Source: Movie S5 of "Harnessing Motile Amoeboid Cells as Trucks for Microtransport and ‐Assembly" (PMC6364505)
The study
The authors mix the social amoeba Dictyostelium discoideum (AX2 wild type) with micrometre-sized objects of different materials and sizes, and film what happens when cells and objects share a surface, with or without a chemical signal.

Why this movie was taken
It is one of the tests with an imposed chemical gradient. Cells were starved for about 3 h in phosphate buffer, then mixed with agar particles coated with wheat germ agglutinin (up to 50 µm in diameter) and left about 30 min to settle in a commercial ibidi µ-Slide Chemotaxis chamber. The chemoattractant cAMP is set up to rise from 0 at the right to 10 µM at the left over 1 mm, by diffusion between two reservoirs. No fluorescent marker is mentioned; the images are greyscale. Single panel, 10x magnification, one image every 30 s, for 2 h 15 min. The printed clock is hours:minutes; scale bar 200 µm.

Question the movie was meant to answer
How do the cells move in the cAMP gradient, and what, if anything, happens to the agar particles when cells meet them?

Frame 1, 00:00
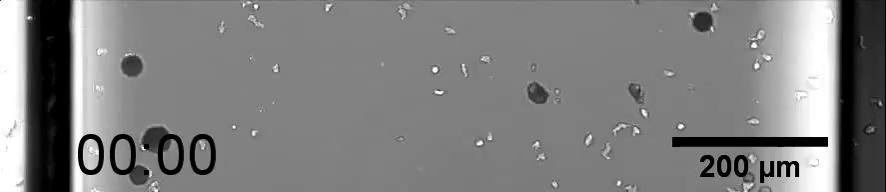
Starved *Dictyostelium* amoebae share a surface with agar particles and are about to be tested for directed migration and for what they do to objects too big to engulf. Starvation switches the cells from feeding toward aggregation, and they begin to make the cAMP receptor cAR1. In other work, cAR1 signals through G proteins and Ras to drive actin protrusion on the side facing higher cAMP, while myosin II contracts the rear. At about 3 h this machinery is probably still maturing. The imposed cAMP should rise toward the left reservoir, but it is invisible here. Cells read a gradient well only near their receptor's dissociation constant and lose it once receptors saturate (PMC7066204). Because 10 µM lies far above that range, guidance may at first be best near the low-cAMP side.

The lectin coat, wheat germ agglutinin, binds sugars on cell surfaces, so it should help cells grip the particles. A gripping cell could then drag, push or simply crawl over one.

At the start the cells are mostly single or in small loose groups, more of them in the low-cAMP half. Rounded and elongated shapes are mixed, with no obvious shared orientation. The dark particles, roughly 20 to 35 µm across, dwarf the cells. Several already have cells at or close to their edges, but a still frame cannot show attachment or force.

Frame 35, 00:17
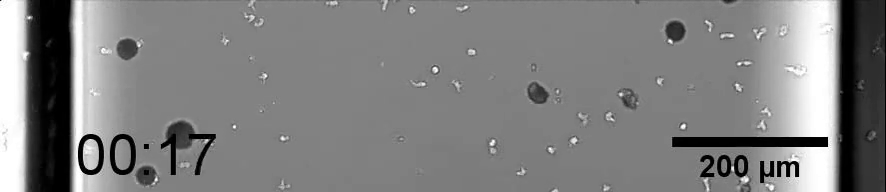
The amoebae are now moving particles far larger than themselves, and the gradient alone does not set the direction. The particle near the low-cAMP edge shifts about 35 µm toward the presumed source in 17 min, whereas a large one near the source first drops against its neighbour, then separates and ends about 30 µm down-gradient. A third wanders back and forth. Cells touch the edges of these particles during parts of the interval, while the mid-field particle without an obvious motile cell stays put, which argues against bulk flow. Probably lectin-gripped cells pull or push through actin protrusion and myosin contraction, with the direction set by whichever cell is attached.

Near the low-cAMP edge, many cells lengthen along the gradient axis, consistent with receptor-guided polarity. Farther in, cells form a loose diagonal row around 11–14 min that partly breaks up by 17 min. This could reflect cell-to-cell cAMP relay, but chance alignment remains possible. Net advance toward the source is still modest.

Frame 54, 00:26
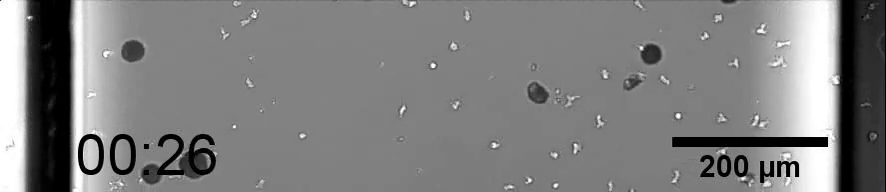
The amoebae keep moving the particles, in fits and starts and with frequent changes of direction. Near the source, the large particle travels about 40 µm obliquely down-gradient and ends near its smaller neighbour. A cell stays at or just ahead of its down-gradient edge for much of the trip, which suggests pulling, although the clock hides part of the contact. The particle slips back around 22 min and covers nearly half its net path in the last stretch, as if grip or traction varies.

The particle near the low-cAMP side also moves about 40 µm net but zigzags across the gradient, gaining about 30 µm toward the source. It averages up to 15 µm/min over two minutes and once, around 00:19, jumps nearly 20 µm in 30 s with a cell at its lower edge. Free cells here crawl at only about 4 µm/min, so this young, slow population cannot produce such a jump by steady hauling. A gripped sphere probably rolls when a cell pulls on its side. The mid-field particle stays put although a cell now comes close, so proximity alone is not enough.

Near the low-cAMP edge, cell shapes are now branched and variously oriented, and cells drift up-gradient by less than 1 µm/min, weakening the earlier sign of gradient alignment.

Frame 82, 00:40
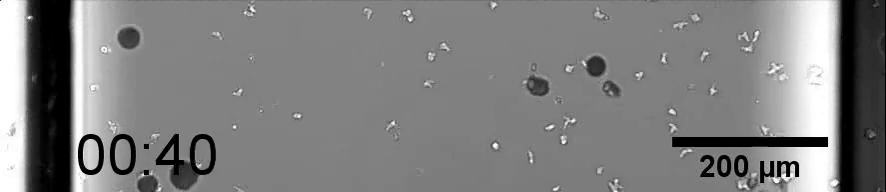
The amoebae now appear to carry a particle steadily toward the presumed cAMP source, and the free cells around it head the same way. The round particle near the low-cAMP side, which zigzagged before, travels about 70 µm up-gradient in 14 min. Bright cell material repeatedly appears on its source-facing or lower edge, which fits pulling by an attached cell, probably gripping through the lectin while actin protrusion leads. The mean pace, about 5 µm/min, matches that of unladen cells nearby, though short bursts are faster. The identity of the carrier cannot be followed throughout.

The smaller irregular particle turns and follows about 30 µm. Around 00:36 a cell sits between the two, so one cell may briefly engage both.

The mid-field particle, immobile until about 00:37, then turns and shifts roughly 10 µm after a cell comes close, so it was probably movable but lacked a gripping cell.

In the low-cAMP third, nearly every moving free cell now gains ground toward the source, at about 3 µm/min on average, although shapes stay branched and paths wind. Mid-field and nearer the source, cells still wander without a clear net heading, as expected if high cAMP hides the slope there. This is the first sign of chemotaxis, and one directed particle fits it.

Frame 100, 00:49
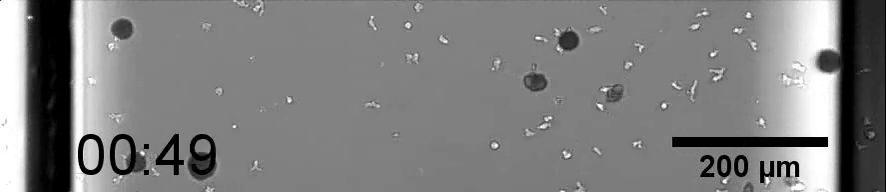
The amoebae keep shuttling particles, but last interval's steady up-gradient transport does not hold. The round particle gains about 25 µm toward the presumed source by 00:43, then moves mainly across the gradient. Cells repeatedly touch its edge, so a changed cell heading or grip, or a handover between cells, could redirect it. The irregular particle turns as it moves about 20 µm down-gradient and then returns, as expected if off-centre cell forces twist it. The mid-field particle barely moves after 00:42. Near the source, the large particle shifts down-gradient while its smaller neighbour separates from it.

A new particle enters from the low-cAMP reservoir and covers roughly 50 µm up-gradient from 00:46 to 00:49. At about 15 µm/min it outpaces the free cells beside it. No carrier cell is clear in the edge glare, so rolling or drift remains possible, although nearby cells are not swept along.

Free cells near the low-cAMP side continue to advance up-gradient, most of them at 4–6 µm/min, although individual headings scatter. The gradient therefore biases the cells more reliably than it does their cargo, whose direction also depends on where it is gripped.

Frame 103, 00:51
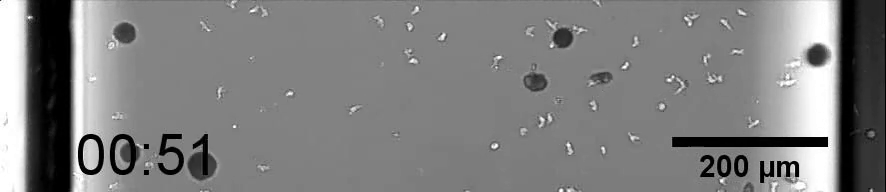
The amoebae are now turning a particle over as well as dragging it. The irregular particle moves about 25 µm in roughly 1.5 min, partly up-gradient and partly across it, while its outline changes from compact to narrow and elongated. Cell material shifts around its edge and ends at the source-facing end, while another cell just below is left behind. A cell pulling off-centre through its lectin grip would probably produce this mix of tumbling and travel.

The round particle creeps only about 8 µm up-gradient with cells touching several sides, so opposing pulls may slow it. The mid-field particle stays still, again arguing against bulk flow.

The newcomer near the low-cAMP edge moves in steps: first sideways, then about 11 µm up-gradient in 30 s, then little more. This stop-and-go motion suits a cell carrier better than smooth drift. However, the visible neighbouring cell comes close only as the particle approaches it, so any carrier is probably hidden. Most free cells on this side keep edging up-gradient, so the bias persists while the cargo turns.

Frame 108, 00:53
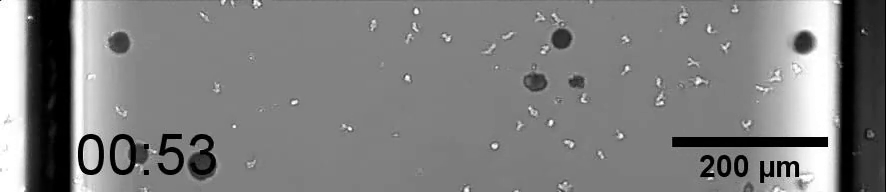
The amoebae now haul two particles up-gradient in pulses. The irregular particle gains about 30 µm toward the presumed source in 2.5 min. Half comes in one 30 s step, as its outline shortens from elongated to compact and its trailing end swings in. That step is too fast for steady crawling, so a cell gripping near the source-facing end, where bright material shows just beforehand, probably tipped it over.

The newcomer first moves across the gradient, then about 17 µm up-gradient in the last minute, at crawling speed. Bright material at its source-facing edge around 00:52 strengthens the case for an attached carrier. Neighbouring cells stretch along the gradient axis and advance separately, while others appear at the reservoir edge.

Free cells on this side keep their up-gradient bias, several shifting 10–20 µm, while a rounded cell and the mid-field particle stay still, arguing against flow. The round particle stalls as cells pull away from it. Near the source, particles move differently: one mostly across the gradient, its partly hidden neighbour briefly down it.

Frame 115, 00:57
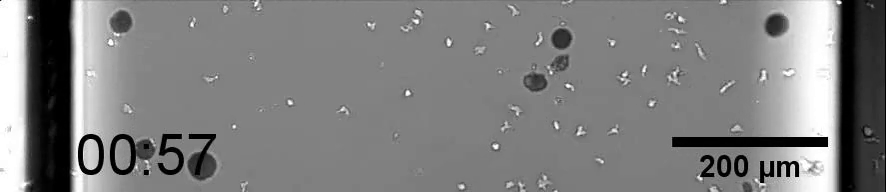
The amoebae near the low-cAMP edge keep advancing up-gradient, and the bias is now spreading into mid-field cells. At the edge, two cells behind one another advance about 10 and 16 µm toward the presumed source in roughly 3.5 min, a third stays ahead, and another follows from the reservoir edge. Their shapes keep switching between upright, branched and elongated, as pseudopods are extended and withdrawn. This file fits chemotaxis to the imposed gradient, perhaps with cells following cAMP released by those ahead, but it is too loose to call a stream. Close to the source, cells still show little net heading.

The newcomer particle outpaces them, gaining about 35 µm up-gradient in bursts, with a sideways jump around 00:56. The two visible neighbours are not its carriers, and no attached cell is clear now, so any carrier is probably hidden underneath.

The irregular particle turns and travels about 30 µm obliquely up-gradient with cell material at its leading edge, ending beside the round one. That particle and the mid-field one stay still, while near the source one particle moves about 27 µm mainly across the gradient, so transport remains local to individual particles.

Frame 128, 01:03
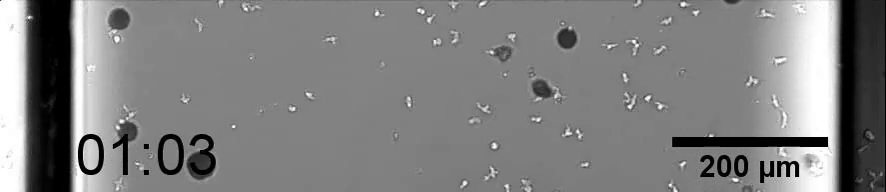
The amoebae keep hauling single particles toward the presumed cAMP source, and free cells over most of the field now follow that direction. The irregular particle breaks away from beside the round one and travels about 75 µm up-gradient in 6 min, near 12 µm/min, with cell material at its source-facing or lower edge for much of the run. It outpaces most free cells, which crawl at 6–7 µm/min, so tumbling probably adds to the pull. The newcomer also gains about 55 µm, zigzagging across the gradient until the field edge cuts most of it off. A small bright spot at its source-facing edge around 01:01 hints at its carrier.

The irregular particle slides past the mid-field one without dragging it along. Then a cell reaches the mid-field particle's down-gradient side, and it turns and shifts roughly 12 µm that way, so a new grip probably freed it, again locally. Near the source, the smaller particle moves about 30 µm obliquely up-gradient with a cell alongside, while its large neighbour stays still.

Near the low-cAMP edge every tracked moving cell gains ground up-gradient, at about 6 µm/min. Single cells still step sideways or back up briefly, as expected of a biased but noisy walk.

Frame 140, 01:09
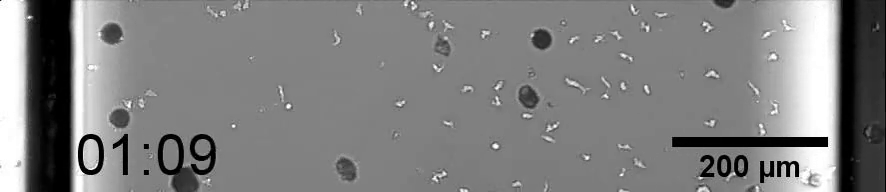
The amoebae reveal here how grip controls transport: particles move while cells hold on and stop when they let go. Two cells work around the mid-field particle from its down-gradient side to its source-facing side as it turns and shifts about 18 µm obliquely up-gradient, reversing its earlier drift. Once they crawl off toward the source, it nearly halts. The lectin bond is therefore probably reversible, breaking when the cell's traction exceeds its grip.

The round particle restarts similarly. Cell material first shows on its side edge while it barely advances, then at its source-facing edge, and most of its 30 µm gain follows, as expected of pulling. The irregular particle gains about 80 µm in two runs separated by a near-stall.

A new lower mid-field particle enters the field mainly across the gradient, with a cell on its leading edge as it comes in, so it too is probably pulled. Direction then depends on that one cell, and near the source another particle reverses. Free cells near the low-cAMP side nevertheless elongate and advance up-gradient almost without exception, at about 8 µm/min, strengthening the case for chemotaxis, while one rounded cell stays put.

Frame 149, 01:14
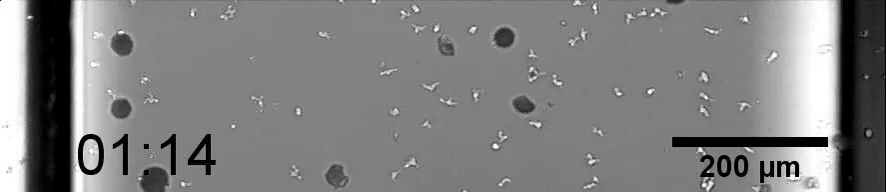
The amoebae now haul a particle up-gradient on both sides of the field, while elsewhere grip produces turning or reversal. A dark round particle on the low-cAMP side gains about 45 µm, fastest after 01:12. Cell material marks its source-facing edge at the start and again around 01:14, and is hidden in between, so a carrier probably works partly underneath. The large particle near the source gains about 40 µm with no clear carrier until a cell appears at its source-facing edge at the end.

The smaller particle near the source best supports pulling. It moves across the gradient, then briefly down-gradient. Once a cell touches its source-facing edge around 01:13, it returns about 10 µm that way. Its neighbour shifts oppositely, so flow is unlikely.

The irregular particle nearly stalls after its long run. The mid-field particle flattens in outline beside cells and shifts only about 12 µm, probably tipped by off-centre forces.

More free cells now occupy the mid-field, and nearly all that move there go up-gradient, as expected of net chemotactic migration. Close to the source, however, two branched cells mainly reposition across the gradient, consistent with weaker guidance where receptors may be saturated.

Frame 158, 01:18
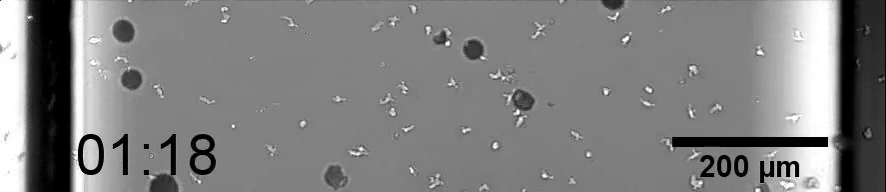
Close to the presumed cAMP source, the amoebae now give the clearest view of pulling so far, but mainly across the gradient. Cell material holds the leading edge of the smaller particle from about 01:15 to 01:17. The particle first creeps, then jumps roughly 17 µm in 30 s, for about 40 µm in all, ending slightly down-gradient. Traction probably built up before a sudden release. Its large neighbour shifts about 13 µm the opposite way across the gradient, so flow is unlikely.

Free cells show the same contrast. Across the mid-field and low-cAMP side they crawl nearly straight up-gradient at 7–9 µm/min, whereas the few near the source are slower and much less directed. That fits weaker guidance where receptors may be saturated.

On the low-cAMP side, transport still runs up-gradient. The dark round particle gains about 40 µm and closes on the nearly stalled irregular one. A particle at the field edge, the earlier newcomer, advances about 75 µm, with any carrier out of view. The flattened particle's outline broadens again with little travel while cells touch opposite sides, as expected of competing forces that tip rather than carry it.

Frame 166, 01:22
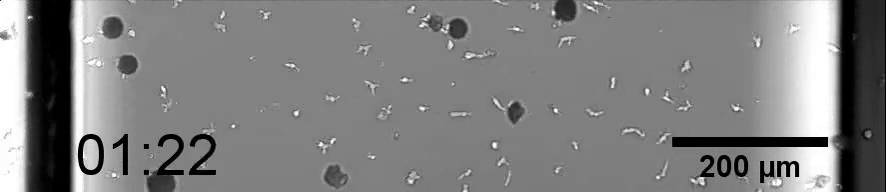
Close to the presumed cAMP source, the amoebae now move particles by changing their hold. As cell material wraps the lower of the two round particles, it first slips about 10 µm down-gradient. It then turns and travels obliquely up-gradient from about 01:21, with cell material at its source-facing side. On the upper one, a cell reaches the source-facing side while another on the opposite edge lets go, and the particle ends about 13 µm up-gradient. Opposing pulls probably resolve when one lectin-mediated grip breaks.

The flattened particle, long held in place, becomes narrow and moves about 18 µm obliquely up-gradient after 01:20, ending with an elongated cell at its source-facing edge. The field-edge particle gains about 60 µm, mostly before 01:21; from about then a cell shows at its source-facing edge, revealing a likely carrier. The lower mid-field particle, with no cell at work on it, stays still, so flow is unlikely.

Near the source, one free cell crawls about 25 µm up-gradient and stops beside a slower one. Chemotaxis, local cAMP relay or chance could explain that meeting. Farther out, nearly all moving free cells head up-gradient.

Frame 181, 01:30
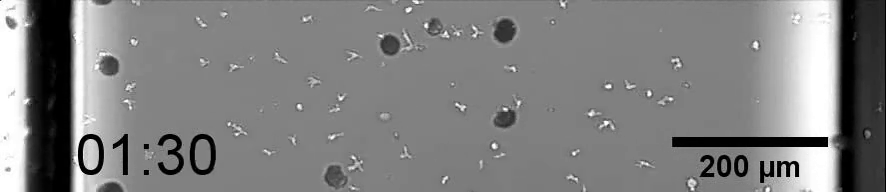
The amoebae now transport four particles up-gradient at once, the strongest sign so far that cell guidance sets cargo direction. The dark round particle gains about 85 µm in 8 min, passing the irregular one, which stays put. Its fastest step, about 30 µm in a minute around 01:26, exceeds steady crawling, so it was probably rolled or released around its neighbour. The field-edge particle gains about 75 µm, with cell material kept at its source-facing edge, as expected of a puller.

Near the source, one partly cropped particle advances about 65 µm, while the upper round one gains 35 µm, then turns across the gradient, slips back and is cut off by the field edge. The lower one barely shifts while a cell holds its underside, then gains about 25 µm after 01:28 as cells gather on its source-facing side, again fitting pulling. Most free cells here now move up-gradient too, so guidance reaches the high-cAMP zone. Cells entering from mid-field, or local cAMP breakdown that relieves receptor saturation, could explain this.

The flattened particle broadens, slips back slightly, then lurches up-gradient. The lower mid-field particle stays still, arguing against flow, and free cells thin out near the low-cAMP edge.

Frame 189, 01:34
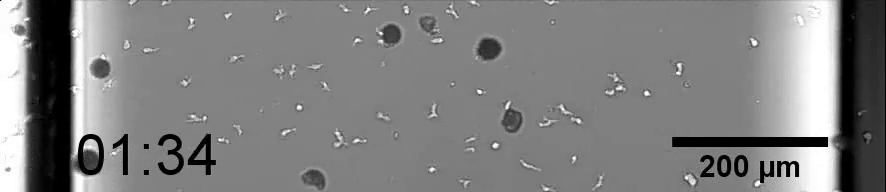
Near the source, the amoebae again show that a particle stops when its cell lets go. A cell holds the source-facing, lower edge of a round particle while it gains about 12 µm up-gradient. From about 01:32 the cell crawls on to the chamber edge and the particle stalls, which fits pulling through a reversible lectin grip. The particle just below it jumps about 24 µm across the gradient in 30 s, too fast for crawling, so it probably rolled or sprang loose before creeping up-gradient.

The dark round particle, so mobile before, makes no net up-gradient progress while cells hold both its source-facing and trailing or lower sides, as if pulls oppose. The lower mid-field particle holds still until about 01:32, then turns and gains about 28 µm up-gradient, with a little cell material at its source-facing edge. The field-edge particle zigzags, while the flattened one slips about 9 µm down-gradient early and then stays, despite a cell on its edge. Directed hauling is therefore less uniform than last time.

Free cells do not share this hesitation. Those in mid-field and near the source keep advancing at 10–12 µm/min. Down-gradient of the flattened particle a group moves toward the source; others briefly line up end to end around 01:32, then bunch up, possibly through cAMP relay.

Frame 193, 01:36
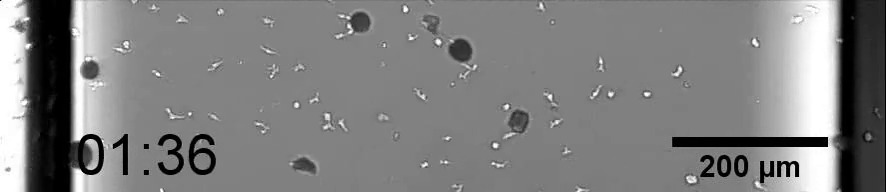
Mid-field, the amoebae now haul two particles toward the presumed source, and one shows its likely carriers plainly. The dark round particle gains about 40 µm up-gradient in 2 min, with cells ahead of it throughout. By 01:36 two of them contact its source-facing side, so several cells probably share the load. At 20 µm/min it is fast for *Dictyostelium*, and rolling may add to it.

The field-edge particle creeps at first, then gains about 30 µm in the last minute. Cell material marks its source-facing edge while another cell arrives underneath, so either could supply the force.

The flattened particle shows that up-gradient cells need not carry cargo with them. An elongated cell reaches its down-gradient edge and passes along its lower side, while the particle shifts about 8 µm the other way, probably by reaction to the cell's traction. The rounded cell beside it is left behind, arguing against flow.

Near the source, two particles creep 12–15 µm up-gradient; the lower stalls at the chamber edge.

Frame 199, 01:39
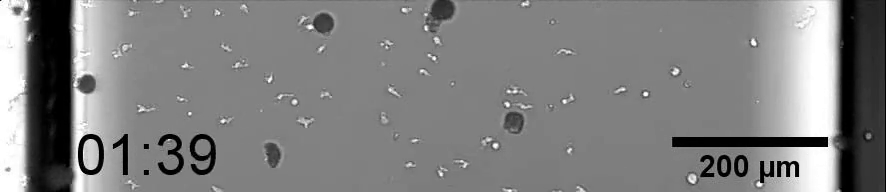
Guided crawling and local mechanics now set cargo motion together. The leading dark round particle keeps cells at its source-facing, lower edge and gains about 45 µm up-gradient in 3 min. An unladen elongated cell on the low-cAMP side advances similarly while a rounded neighbour stays put, so the particle's pace needs no force beyond fast crawling.

The field-edge particle first gains about 25 µm up-gradient and meets the irregular one, with cell material between them. It then swings about 50 µm across the gradient around the nearly stationary irregular particle in 1.5 min. That is too fast for steady crawling, so the bridging cell probably tethers it while it rolls.

The lower mid-field particle tumbles about 40 µm up-gradient in bursts, with cell material at its source-facing edge in several views, so a pulling cell probably flips it as it goes. Near the source, the lower particle restarts and slides obliquely into the dark chamber edge, its carrier unseen. The upper one moves mostly across the gradient, even slipping back slightly as cell material appears source-side: contact there does not guarantee pulling.

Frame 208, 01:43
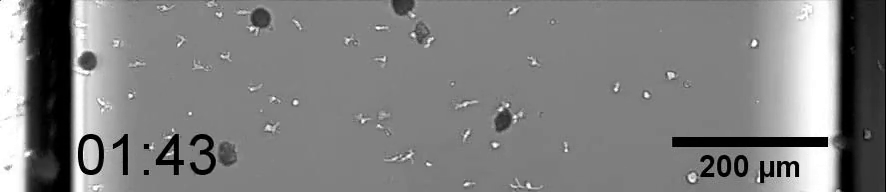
At the chamber edge near the presumed source, a cell changes its hold on a particle and probably switches from pulling to pushing. While cell material sits on the source-facing, upper edge, the particle creeps about 7 µm up-gradient by 01:40. It then slips back and travels roughly 25 µm across the gradient by 01:43, with cell material now behind it. Cell and cargo keep crawling pace, so pushing is plausible, though the particle may have rolled as a cell passed beneath.

Farther out, up-gradient transport continues. The leading dark particle gains about 80 µm at nearly 20 µm/min, with cells repeatedly at its source-facing, lower edge. The lower mid-field particle tumbles about 55 µm, pausing around 01:40–01:41; a cell shows at its source-facing edge around 01:41 and at its lower tip a minute later, a likely carrier. The field-edge particle parts from the irregular one, mostly around 01:41–01:42, as their cell link probably breaks.

The flattened particle turns and shifts about 14 µm only once cells crowd its upper edge, while rounded cells on the low-cAMP side stay put, again arguing against flow.

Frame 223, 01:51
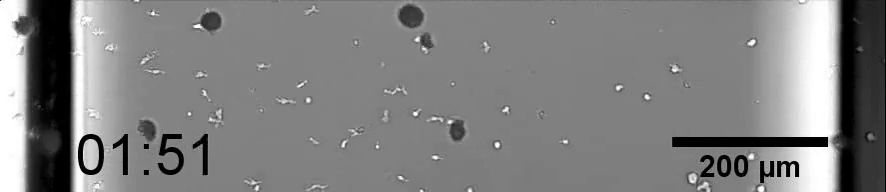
The amoebae have probably now delivered a particle out of the gradient zone, into the presumed cAMP reservoir, though this particle started close to the source and travelled only the last stretch. It creeps about 25 µm by 01:47, then crosses the dark chamber edge and gains a further 60 µm in 4 min. At about 15 µm/min this is fast crawling pace. Cells touch it as it emerges, but the dark edge hides any carrier during the crossing, so a downhill roll remains possible. The large particle that slid into the edge earlier is still inside it.

The long-stuck flattened particle is finally hauled too. It first shifts mainly across the gradient and slips back, then gains about 55 µm after 01:47 as its outline keeps changing, ending with a cell at its source-facing edge. The lower mid-field particle gains about 100 µm, its carrier unclear. The leading dark particle gains 60 µm but nearly stalls around 01:48–01:50, despite a cell near its lower edge.

Near the source every moving free cell now runs up-gradient at about 12 µm/min. The low-cAMP side has emptied of motile cells; only a few rounded ones remain, almost motionless. The irregular particle barely shifts although two compact cells stay against it. Both argue against bulk flow.

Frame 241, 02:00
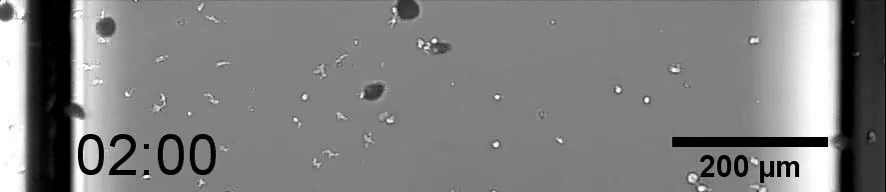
The amoebae are still guided cargo-haulers within the gradient, but beyond it the direction is lost. The leading dark particle gains about 135 µm toward the presumed source at a fairly steady 15 µm/min, a fast crawling pace, with cell material at its source-facing edge in most views. The once-stuck flattened particle gains about 110 µm, tumbling and swinging across the gradient as cells touch its edges. The lower mid-field particle gains about 85 µm by 01:57, then nearly stalls at the chamber edge.

The large particle that had long sat in the dark edge emerges with a jump of about 30 µm around 01:52, which favours a partial roll. It then travels some 70 µm across the former gradient axis and leaves the field by about 01:57. The particle already in the reservoir moves outward about 25 µm by 01:55 and then stays at the field edge. Cells probably find little cAMP slope there, and the different paths argue against flow.

Cells gather on the irregular particle's source-facing side, yet it turns and slips about 20 µm down-gradient, so contact alone does not ensure pulling. Rounded cells on the low-cAMP side remain put.

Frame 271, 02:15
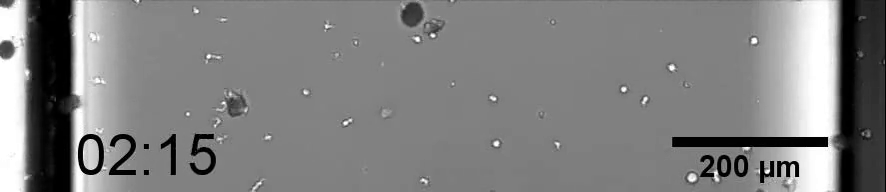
The amoebae end the movie still hauling cargo up the gradient, and a third particle has probably crossed into the presumed cAMP reservoir, the first to come from the low-cAMP side. That leading dark particle, which began near the low-cAMP edge, reaches the chamber edge by about 02:02 and crosses most of it by 02:05, at about 25 µm/min, so rolling probably helped. Cells sit on its far side as it emerges. A particle, probably the same one, then leaves, re-enters and leaves the edge again, consistent with guidance lost beyond the slope.

The once-stuck flattened particle gains about 175 µm in 15 min, at 6–17 µm/min between views. Its outline keeps changing, and several cells cling to its edge at the end, so crawling cells, probably with shared load and some rolling, suffice to move it.

Guidance is not absolute inside either: the field-edge particle gains about 35 µm by 02:10, then returns beside the irregular one, and another stays caught at the chamber edge. Motile cells thin from mid-field while rounded ones stay put, supporting net chemotaxis over flow. Cargo direction therefore follows guided cells statistically, with grip and handovers adding noise.

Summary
Starved *Dictyostelium* amoebae crawl by actin protrusion at the front and myosin contraction at the rear. In other work, cAMP receptors bias this crawling up-gradient. Here cells also grip particles far larger than themselves, probably through the lectin coat, and turn crawling into pulling, pushing or tumbling. Early on (00:00–00:26), particles shift locally in various directions while free cells creep at 3–4 µm/min with little shared heading. Direction then appears first on the low-cAMP side, where 20 of 21 moving tracks go up-gradient between 00:26 and 00:40. It spreads to mid-field by about 01:00 and is seen near the source from about 01:22, while moving cells quicken to about 10–12 µm/min. Cargo follows later and less regularly: between 01:22 and 01:30 four particles move up-gradient together. The leading dark particle then often travels at 15–20 µm/min, from the low-cAMP side to the far chamber edge by 02:05, the third particle to cross it. A once-stuck particle gains about 175 µm from 02:00 to 02:15. Particles stall or reverse when cells leave, change position or possibly pull in opposition. Motile cells have left the low-cAMP side by about 01:50, where a few rounded ones stay behind.

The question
The movie answers it largely. Motile cells migrate toward the presumed cAMP source, with almost no net drift across the gradient. They move particles with them, mostly up-gradient in the second hour: compare 00:51, 01:14, 01:36 and 02:15. The clearest likely carriers are the cells at the dark particle's source-facing edge at 01:36, and stalls after cells depart (about 01:09 and 01:32) support cell-driven transport. Rounded cells and idle particles that stay put argue against bulk flow. In the paper's companion films, 10 µm beads filmed without cells (Movie S2) keep their places within a few micrometres for 90 min, and without a gradient (Movie S1) the beads seen to shift have cells against them. However, cAMP is invisible, those films use other particles and conditions, and some carriers are hidden. Chemotaxis of the free cells is strongly supported, guidance of cargo by them well supported, and rolling probably contributes.

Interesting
1. Contact does not ensure transport. Particles sometimes stay or slip backward with cells attached, perhaps because grip must be strong and unopposed. I am fairly confident of the pattern, less of the cause. Label F-actin and adhesion sites, use traction force microscopy, and vary lectin density or add competing sugar.

2. Some cells stay rounded and nearly still while neighbours migrate. They could be dead, damaged or slow to develop cAMP responsiveness. Their persistence is clear; their state is unknown. Combine a viability dye with a cAR1 reporter, then test responses to a cAMP pulse.

3. Directed movement spreads from the low-cAMP side toward the source, where 10 µM should saturate receptors. In models, cells that degrade attractant see no gradient at first, then start to chemotax once they have lowered it (PMC7066204); *Dictyostelium* secretes such an enzyme, PdsA (PMC11988041). Receptor maturation, slow gradient formation, or simply the arrival of polarised cells from mid-field could also explain it. I am confident of the order, less so near the source where early cells are few, and unsure of the mechanism. Vary starvation time, image a tracer dye, substitute the poorly degraded analogue Sp-cAMPS, and compare mutants lacking adenylyl cyclase A or PdsA.

